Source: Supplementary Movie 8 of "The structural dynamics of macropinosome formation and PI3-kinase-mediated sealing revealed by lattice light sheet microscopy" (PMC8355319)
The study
The authors use lattice light sheet microscopy to film living mouse macrophages in 3D as they take up fluid by macropinocytosis, and follow the plasma membrane together with the lipid products of PI 3-kinase (PI3K).

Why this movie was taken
It is a close view of one ruffling region on a fetal liver macrophage; no drug or added stimulus is mentioned for it. The cells stably express Mem-mNG (mNeonGreen on the plasma membrane and on vesicles derived from it) and AktPH-mSc (mScarlet-I probe that binds PIP3 and PI(3,4)P2, used as a readout of PI3K activity). Four panels show the same region, left to right: Mem-mNG isosurface (blue-grey, outer surface only, interior hidden), merged volumetric intensities, AktPH-mSc alone (magenta), Mem-mNG alone (green). The volumetric panels show the brightest signal along the line of sight, so depth is hard to judge. About 7 s per volume; printed clock (min:s) 00:00 to 04:07. Region stated as 11 x 9 x 12 µm; no scale bar.

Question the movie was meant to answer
How does the membrane change shape in a ruffling region, do macropinosomes form there and how, and where and when does the AktPH signal change?

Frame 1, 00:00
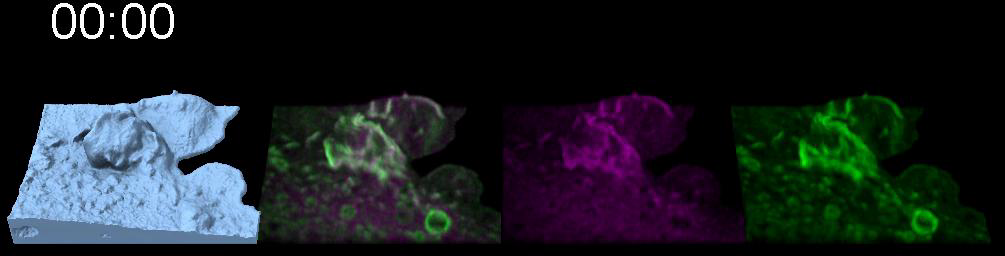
This fetal liver macrophage samples its surroundings by macropinocytosis: actin polymerisation, not labelled here, pushes plasma membrane out as thin sheets, and where these fold and fuse they trap extracellular fluid in a macropinosome. In macrophages generally, PI3K makes PIP3, which is converted partly to PI(3,4)P2, and these lipids help ruffles mature into closed cups. Mem-mNG follows the membrane from surface to vesicle, while AktPH-mSc moves from the cytosol to membrane carrying either lipid, so the movie can test whether the PI3K signal precedes, accompanies or follows closure.

The cell is already ruffling at the start. A crumpled mound of folded membrane rises from the dorsal surface, beside thin, rounded lobes that the cell extends at its margin. AktPH is enriched over this mound and along a curved ridge on the upper lobe, above a diffuse, probably cytosolic background, so PI3K products seem concentrated in the ruffles; stacked membrane could add to the brightness. Near the lower lobe, a large Mem-mNG ring lacks a matching AktPH rim and is hidden in the surface view, fitting an internal vesicle, probably an earlier macropinosome that has lost its PI3K lipids. Whether the mound encloses fluid cannot yet be judged.

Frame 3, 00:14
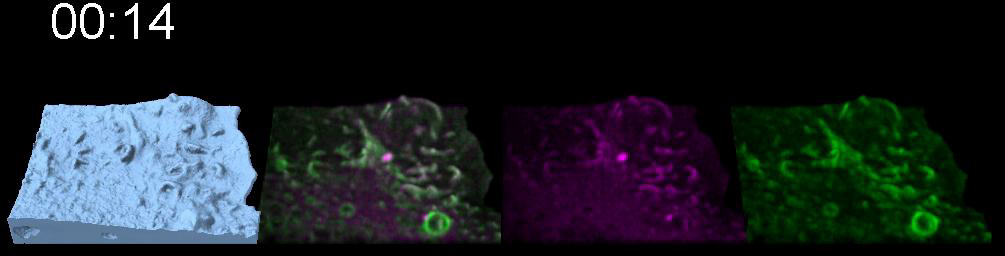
The macrophage takes down its large ruffle within about 14 s while a fresh crop of small ones rises beside it. The mound shrinks to a stub by 00:07 and is almost flat by 00:14, and its AktPH signal falls with it. No large Mem-mNG ring is left beneath, so the ruffle probably subsided without trapping a big vesicle.

At its base, a compact AktPH spot appears at 00:07 and persists. Mem-mNG is not comparably bright there, so stacked membrane alone does not explain it; it may be a small pocket or newly closed macropinosome rich in PI3K lipids, though no lumen is resolved and a probe cluster is possible.

The two lobes meanwhile spread until their margins meet, closing the gap. Short curved ridges appear first on the lower lobe, then across the joined sheet, carrying both markers. PI3K products thus seem to accompany ruffles while these are still open. The older vesicle remains AktPH-poor.

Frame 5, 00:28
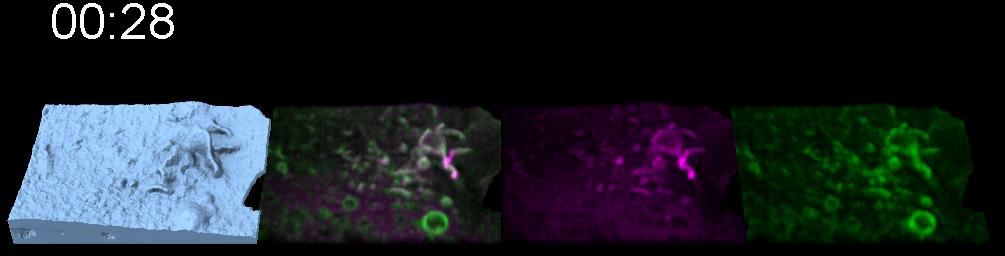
The macrophage gathers its scattered small ruffles into one larger, connected ruffle, a likely step towards a cup. At 00:21 short ridges cluster on the joined sheet; by 00:28 a long curved wall with side branches stands there, bordering a raised area, while ruffles farther back on the dorsal surface flatten. The sheet's upper margin spreads outward, mostly by 00:21, as its lower margin draws back.

PI3K products now build up locally on this wall: AktPH brightens first at its outer end (00:21), then along a branched band. Mem-mNG does not rise to match, so extra membrane alone cannot explain it; local PI3K activity probably does. The signal therefore strengthens on a ruffle still exposed at the surface. Both markers also outline a rounded area behind the wall, perhaps a forming pocket, but closure is not evident.

The earlier compact AktPH spot fades without a resolved ring, leaving its identity open.

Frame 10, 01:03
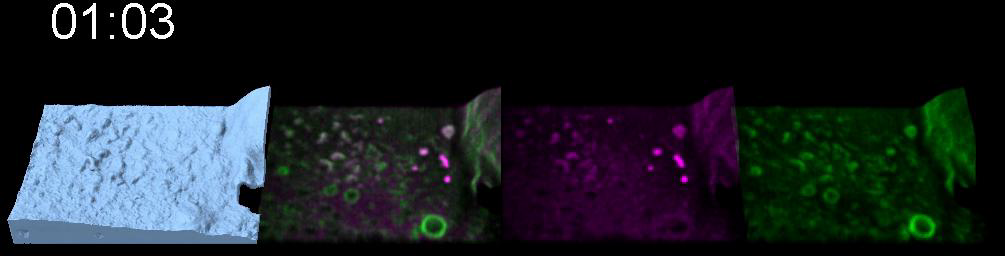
The macrophage dismantles the branched ruffle and leaves small macropinosomes where it stood, and these gain PI3K lipids only after the ruffle has gone. The wall still stands at 00:35, shrinks to a remnant by 00:42 and is nearly gone by 00:49. A small rounded Mem-mNG ring is already visible beside the remnant at 00:42, then lies alone under the smoothed surface, as expected of a closed vesicle, although the closing step itself is not resolved. Its AktPH is weak, no more than on the ruffle remnant, until 00:49; it then climbs to about three and a half times that level above background by 01:03, while Mem-mNG hardly changes. A second, smaller compartment nearby brightens in the same way. This order favours a burst of PI3K products after closure, though a hidden narrow connection to the surface cannot be excluded.

AktPH also remains in several compact, Mem-mNG-poor spots after the wall has gone. These are perhaps tiny PI3K-rich vesicles or tubules, so some of the signal I assigned to the exposed wall at 00:28 may already have come from them. The older large vesicle shows as an AktPH-dark hole, which supports a fluid-filled lumen excluding cytosolic probe.

Meanwhile the sheet at the margin rises into a tall, broad veil, folding near its base by 01:03, with only modest AktPH.

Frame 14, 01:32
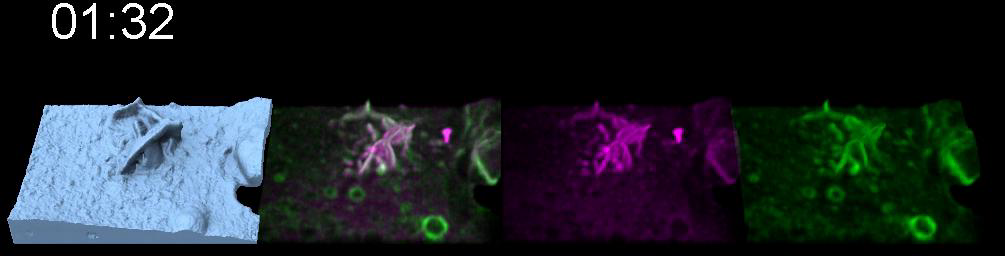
The macrophage builds a new dorsal ruffle that partly roofs over an open pocket, a plausible route to trapping fluid. Small ridges scatter at 01:10; by 01:17 a tent of slender ribs stands among them, and by 01:32 a tall sheet bridges several ribs and overhangs a hollow still open at one side. In other macrophages, actin-rich "tent poles" lift veils in this way; these ribs may be similar, but actin is unlabelled.

AktPH outlines the ribs as they rise, then strengthens across the whole ruffle by 01:32. Folded membrane contributes, but this visibly open structure supports some PI3K products accumulating before closure.

The rounded compartment left from the earlier ruffle behaves differently: with no ruffle above it, its AktPH keeps rising to a peak near 01:17 as it shrinks to a compact, Mem-mNG-poor body. It is probably losing fluid and membrane while PI3K lipids accumulate on what remains, so the strongest signal here follows probable internalisation. Neighbouring AktPH spots disappear, perhaps by fusion or lipid turnover. Meanwhile the marginal veil lowers and folds inward without comparable AktPH enrichment.

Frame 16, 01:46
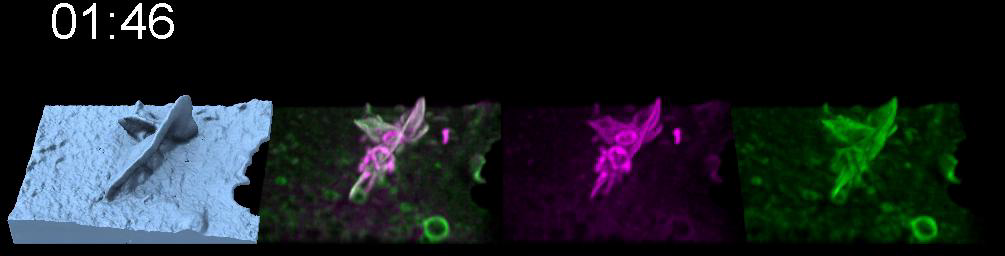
The macrophage now appears to form macropinosomes at the base of its ruffle, where smaller ruffles run into the larger one, while the sheet above keeps growing. Between 01:32 and 01:39 the small curved sheet in front of the tent and a small ruffle behind it both join the large sheet, and the open hollow beneath is closed off or hidden behind a continuous wall. Collision of neighbouring ruffles could pinch fluid between them without the large sheet having to fold over. The wall then lengthens, and one end rises into a tall fin by 01:46.

Near the base, AktPH outlines one oval ring at 01:39 and a second, brighter ring at 01:46, where arched ribs and a compact AktPH spot had been. These probably mark nascent macropinosomes or nearly closed cups; the membrane fusion itself is not resolved and a remaining opening could be hidden. Mem-mNG is not similarly bright on the rings, so PI3K products seem concentrated there relative to the fin and the neighbouring flap. Enrichment thus began on open ruffle and is now focused on the probable compartments.

The marginal veil collapses and the margin retracts, with no new AktPH-rich ring there.

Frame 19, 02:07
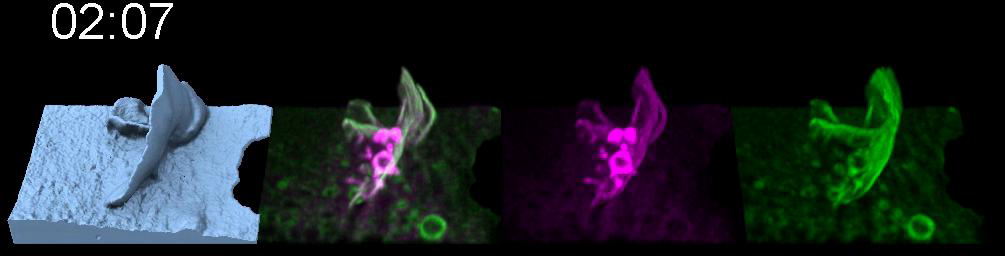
The macrophage now loads PI3K lipids strongly onto the compartments at the ruffle base while the sheet above keeps extending. The sharpest rise comes in a single interval, 01:46 to 01:53, about 14 s after the small ruffles joined the wall, and the AktPH rims then stay at the display ceiling. This burst is stronger than anything seen on the open ruffle, so it probably follows closure, as on the small compartment left by the earlier ruffle; no closing step is resolved, however.

The lower ring keeps its bright, thick rim, and a small matching Mem-mNG ring is clearer by 02:00. The upper ring condenses into compact, very bright bodies, perhaps shrinking or fragmenting vesicles. An arched gap under the wall at 01:53 is gone by 02:00. Together these favour internalised macropinosomes. The fin has abundant Mem-mNG but much less AktPH, so membrane amount cannot explain the enrichment.

From 01:46 to 02:07 the fin rises and its far end curls into a fold, making a deep furrow that is still open. The flap on the other side also rises into a small, bowl-like fold. Actin polymerisation probably drives both.

The compact AktPH spot left from the earlier ruffle disappears between 01:53 and 02:00, probably through lipid turnover or movement out of view.

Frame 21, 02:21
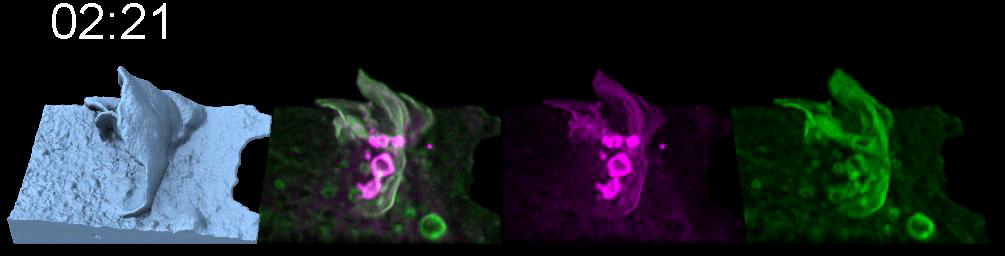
The macrophage now moves its ruffle independently of the AktPH-bright compartments, strengthening the case that these are internalised macropinosomes. Between 02:07 and 02:14 the foot of the fin sweeps sideways across the cell surface, yet the main AktPH ring barely moves. The surface beside the fin shows no matching opening, although a narrow connection could be missed.

The main ring keeps a dark lumen and a matching, fainter Mem-mNG rim, so it probably holds fluid within a PI3K-lipid-rich membrane. Below it, a second curved AktPH body brightens by 02:14 and becomes more compact by 02:21. The upper bodies begin to show dim centres, so at least some are probably small vesicles rather than solid probe clusters. A tiny AktPH spot appears across the fin at 02:14 and persists, its identity unclear.

Meanwhile the fin broadens and leans over the neighbouring flap, whose folds curl outward. This could trap more fluid, but the space remains open.

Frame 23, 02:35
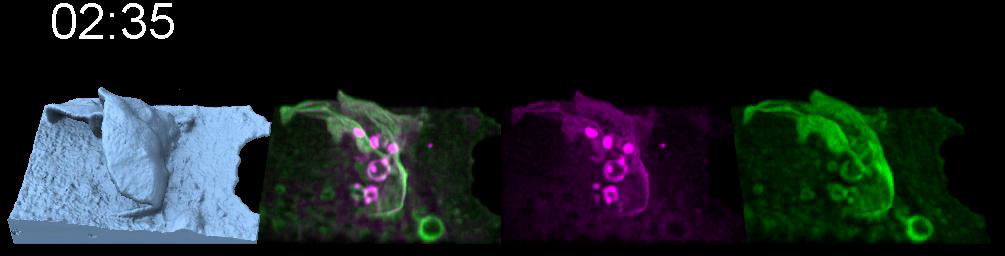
The macrophage is folding its fin down over the surface while the compartments beneath begin to lose their strongest PI3K signal. From 02:21 to 02:35 the fin's crest drops and its free edge sweeps out over the neighbouring surface, leaving a dark slit beneath. The flap spreads into a broad overhanging shelf, and a smaller sheet behind the fin subsides. This could trap fluid in a large pocket, but the space remains open, and both sheets carry plentiful Mem-mNG with only modest AktPH.

The main ring stays in place, but its AktPH rim thins and dims as its Mem-mNG rim becomes clearer. PI3K lipids are thus probably being turned over while the vesicle persists. A bright spot within its outline at 02:35 could be a membrane bud or an overlapping vesicle.

The curved lower body resolves into a small ring with satellite spots, supporting a small vesicle, perhaps after rounding up or fragmenting. The upper bodies rearrange into three separate spots, one newly distinct near the flap's base from 02:28.

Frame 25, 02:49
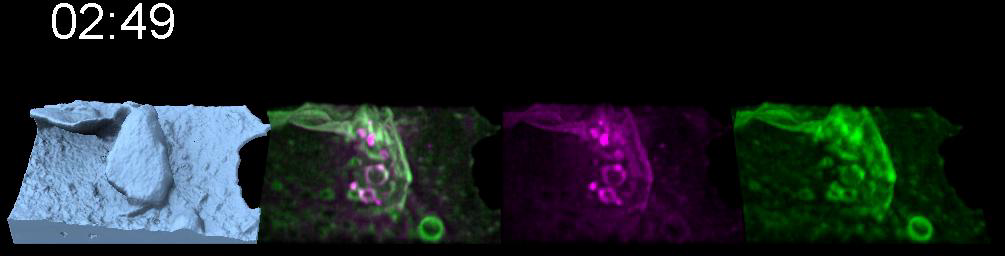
The macrophage collapses its fin onto the dorsal surface while PI3K lipids continue to decline on most compartments beneath. The fin's crest falls mainly between 02:42 and 02:49, and its free edge broadens into a flap lying close to the surface. The neighbouring shelf extends and joins the fin's upper part more continuously, roofing a deep, shadowed recess. This arrangement could trap fluid, but the recess and a slit under the flap remain open. AktPH stays modest on both sheets.

The main ring keeps its size and lumen as its AktPH rim dims further, as expected if phosphatases are outpacing PI3K on an internal vesicle; its Mem-mNG rim holds steady, so the membrane itself is not being lost. The bright spot within its outline is gone by 02:42, so it was probably an overlapping or transient structure. Of the upper bodies, the one nearest the fin fades most. At the lower site the small AktPH-rich vesicle now lies against a second Mem-mNG ring with little AktPH. That neighbour probably predates this ruffle: a ring like it was already there when the tent rose and can be followed beside the ruffle's foot, apart from a brief spell hidden by membrane. The two thus probably differ in age, the older having already lost its PI3K lipids. AktPH spots persist around them, perhaps as buds or tiny vesicles. The isolated spot across the fin nearly disappears.

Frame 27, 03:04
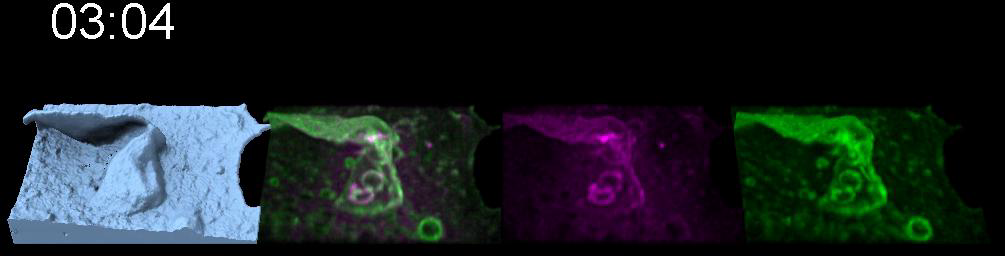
The macrophage now appears to seal part of the fin against its dorsal surface, a possible route to trapping a larger fluid pocket. By 02:57 most of the slit under the flap's free edge has vanished and the flap grades smoothly into the surface. A crease then deepens across it, as if the sheet were settling. Tight contact below resolution could look the same as fusion, and a narrow gap remains at one corner. No AktPH rise marks the new seam. The neighbouring shelf tilts up, leaving its deep recess open.

Beneath, the probably older, AktPH-poor vesicle gains an AktPH rim at 02:57 while pressed against its AktPH-rich neighbour, and by 03:04 the two look like one oval ring. Fusion of a new macropinosome with an older one would explain both the shared lipid and the shape, although overlap or transfer from the spot attached to the older vesicle cannot be excluded; nearby satellite spots disappear. The main ring persists with weak AktPH, and the upper bodies dwindle to one bright patch, so PI3K lipid loss continues there. The isolated spot across the fin is visible again, so its earlier dimming was temporary.

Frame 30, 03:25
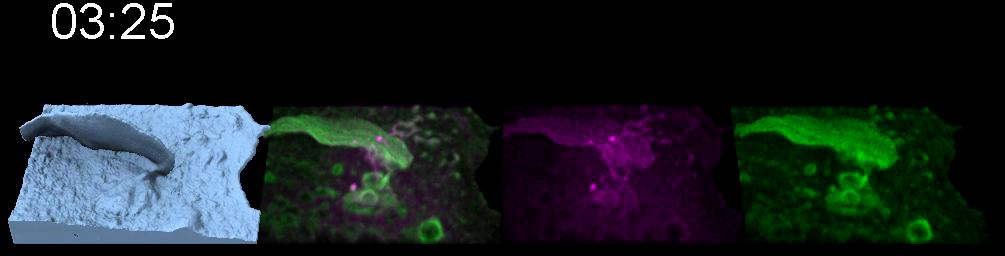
The macrophage flattens the settled flap back into its dorsal surface, probably without capturing a large macropinosome. Between 03:04 and 03:18 the flap breaks into ridges and a low mound, leaving only faint creases and a narrow stalk by 03:25. No large new Mem-mNG ring remains, so the sealing I suggested at 03:04 now looks more like collapse, although a pocket that emptied quickly is possible.

Beneath, Mem-mNG still shows the main ring and a smaller one below while their AktPH rims fade almost to background, so the vesicles seem to outlast their PI3K lipids. The lower oval became a smaller round ring by 03:11, making fusion less certain. Compact AktPH spots persist beside it and under the shelf, perhaps tiny vesicles or buds; the isolated spot across the fin weakens through 03:18, now with matching Mem-mNG, and is lost among new small ridges by 03:25.

The shelf meanwhile extends its tip over the stalk, probably by actin-driven protrusion. AktPH there rises modestly in a folded network by 03:25, and thin ridges behind it carry both markers, suggesting renewed PI3K activity on open ruffles, though overlapping membrane could contribute.

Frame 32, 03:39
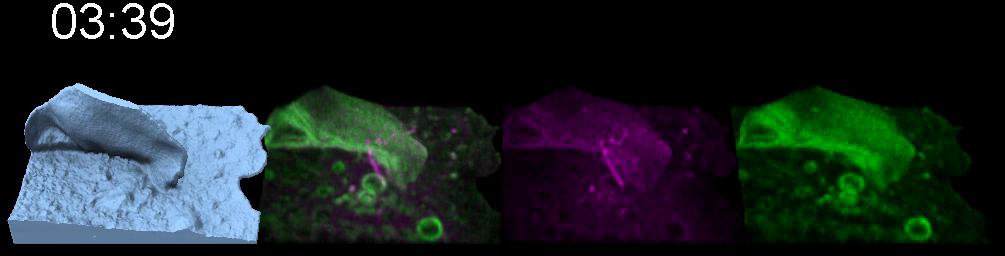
The macrophage raises the shelf into a tall, concave sheet, probably by actin-driven protrusion, while its tip extends over the surface and absorbs the narrow stalk. By 03:39 the far end arches away from the surface, leaving an open hollow beneath, so fluid could be partly enclosed but is not yet trapped. AktPH stays modest over most of this Mem-mNG-rich sheet, and the ridges behind it largely subside, so the renewed PI3K activity I suggested there did not last.

Under the sheet's base, AktPH instead concentrates in a thin line at 03:32 that becomes a straight, bright rod by 03:39. Mem-mNG does not brighten to match, which fits a PI3K-lipid-rich tubule or narrow fold; although it ends near the main ring, projection cannot show whether they connect. The bright spot above it disappears by 03:39, perhaps merging into the rod.

The main ring and smaller vesicles below persist in Mem-mNG with almost no AktPH rims, further evidence that they outlast their PI3K lipids.

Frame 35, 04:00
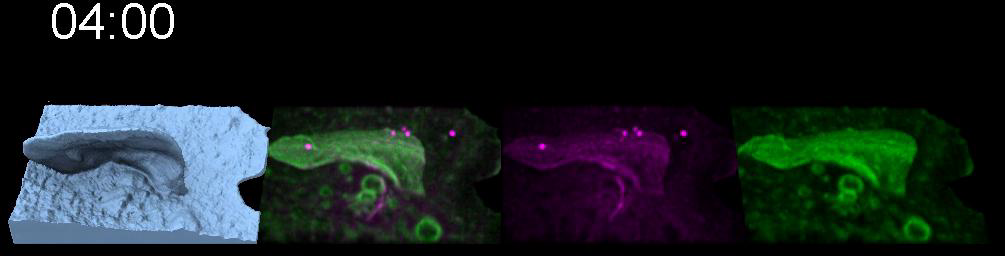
The macrophage lowers its tall sheet abruptly after holding it nearly upright, making a long, scooped overhang that could enclose fluid but is still open. The far-end gap narrows through 03:53, then by 04:00 the crest drops and the sheet curls over a deep hollow with small folds inside. Loss of actin support or active inward curling could each do this. AktPH stays modest over most of the sheet, with a thin line along its base.

The AktPH-rich rod forms a hooked upper end at 03:46, then bends and dims into an arc beside the main ring by 04:00. Such bending favours a flexible tubule or narrow membrane fold over a rigid structure, though its contact with the ring is unproven. The main ring and its smaller neighbour persist without fully regaining AktPH rims.

Compact AktPH spots brighten across the sheet from 03:46, at its far end by 03:53 and along its crest by 04:00, without matching Mem-mNG; they may be tiny PI3K-lipid-rich vesicles or probe clusters.

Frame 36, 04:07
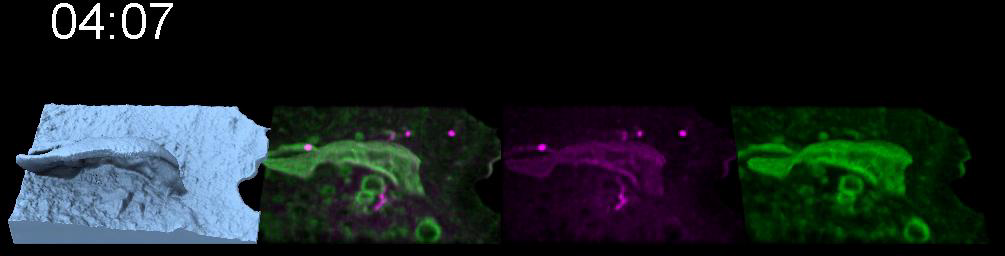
The macrophage keeps folding its sheet down, and the movie ends before this overhang traps fluid. Between 04:00 and 04:07 the crest drops further and rolls over, making the scooped hollow shallower and narrower along its length, yet its front stays open. The far end narrows and seems to twist, with Mem-mNG outlining separate folds there. This could precede closure or be another collapse, like the earlier flap. AktPH remains modest over the sheet, so no PI3K burst accompanies the folding.

Beside the main ring, the AktPH arc shortens into a kinked, jagged body within one interval, which fits a flexible tubule buckling or starting to fragment better than a stable fold. The main ring and its smaller neighbour keep clear Mem-mNG outlines without AktPH rims. The probable macropinosomes therefore remain after PI3K lipids, enriched on the open ruffle and then at its base, have largely gone. Some compact AktPH spots along the crest fade, while those at the far end and across the sheet persist.

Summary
This macrophage repeatedly raises dorsal membrane sheets, probably by actin polymerisation, and most collapse without visibly trapping fluid. The opening mound flattens by 00:14. A branched ruffle stands from 00:28 and is dismantled by 00:49. It leaves a small Mem-mNG compartment, resolved from 00:42, whose AktPH is weak at first, climbs from 00:56 to a peak near 01:17 under smoothed membrane, and whose outline shrinks meanwhile.

The most productive episode begins with a ribbed, partly roofed ruffle at 01:32, where PI3K lipids build up moderately while it is visibly open. Small ruffles in front and behind join it by 01:39. AktPH outlines rings at its base at 01:39–01:46 and surges to the display ceiling at 01:53. The rings stay bright beneath a growing fin through 02:21, and the main one, roughly 1 µm across, barely moves as the fin's foot sweeps sideways, so they are probably internalised macropinosomes. The main rim's AktPH falls from 02:28 and is almost at background by 03:25, whereas its Mem-mNG holds steady and still outlines it at 04:07. The cell's diffuse AktPH signal changes little over that time, so bleaching does not explain the loss; PI3K lipids are probably turned over before the vesicle disappears.

The fin settles and flattens by 03:25. A neighbouring shelf grows into a tall, overhanging sheet, still open at the end.

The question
The movie answers most of this. Membrane changes shape clearly: ribs become a tent (01:17–01:32), smaller ruffles join it to make a wall and fin (01:39–02:21), and sheets curl or collapse (02:35–04:07). Macropinosomes probably form at the ruffle base where small ruffles meet the large one, but no fusion step is resolved and no fluid tracer confirms uptake. AktPH changes in three phases: a moderate rise on open ruffle by 01:32, a much stronger burst on the basal rings at 01:53, after the ruffles have joined, and a decline nearly complete by 03:25. The earlier compartment, which brightens only after its ruffle has gone, also supports a burst after closure. A longer recording of this same region, overlapping from 02:57 (Supplementary Movie 5), gives a clearer case: a later large sheet folds over and seals, and its membrane becomes strongly AktPH-positive only minutes afterwards. AktPH cannot distinguish PIP3 from PI(3,4)P2; in other macrophages PIP3 comes first and PI(3,4)P2 appears during cup closure (PMC4310286).

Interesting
First, the fin and later sheet carry abundant Mem-mNG but modest AktPH, roughly half as much relative to membrane on the late sheet as on the ribbed ruffle. It is tempting to read low AktPH as a sign that a sheet will not be taken up, but the later sheet in the longer recording sealed with only modest AktPH. PI3K products may therefore mark the closed compartment more than they predict closure. Confidence is moderate, from one region; many ruffles could be scored with fluid dextran and an actin probe, with and without PI3K inhibition.

Second, an AktPH-rich rod appears at 03:32–03:39 near the AktPH-poor main ring, then bends and kinks by 04:07. It could be a recycling tubule that keeps or regains PI3K lipids. Confidence is low, because contact is unproven and a narrow surface fold is possible; sorting-nexin markers or correlative electron microscopy could test this.

Third, a small AktPH-poor vesicle that probably predates the ruffle gains an AktPH rim at 02:57 while touching an AktPH-rich neighbour. A new macropinosome may share lipid with an older one by fusing with it. Confidence is low, because the oval seen at 03:04 is a single round ring by 03:11 and overlap is possible; differently coloured pulses of dextran would test mixing.

Compact AktPH spots lacking matching Mem-mNG, near the ruffle and far from it (02:21, 04:07), remain unidentified: tiny PI3K-lipid-rich vesicles or probe clusters. A lipid-binding-dead AktPH mutant would help separate these.

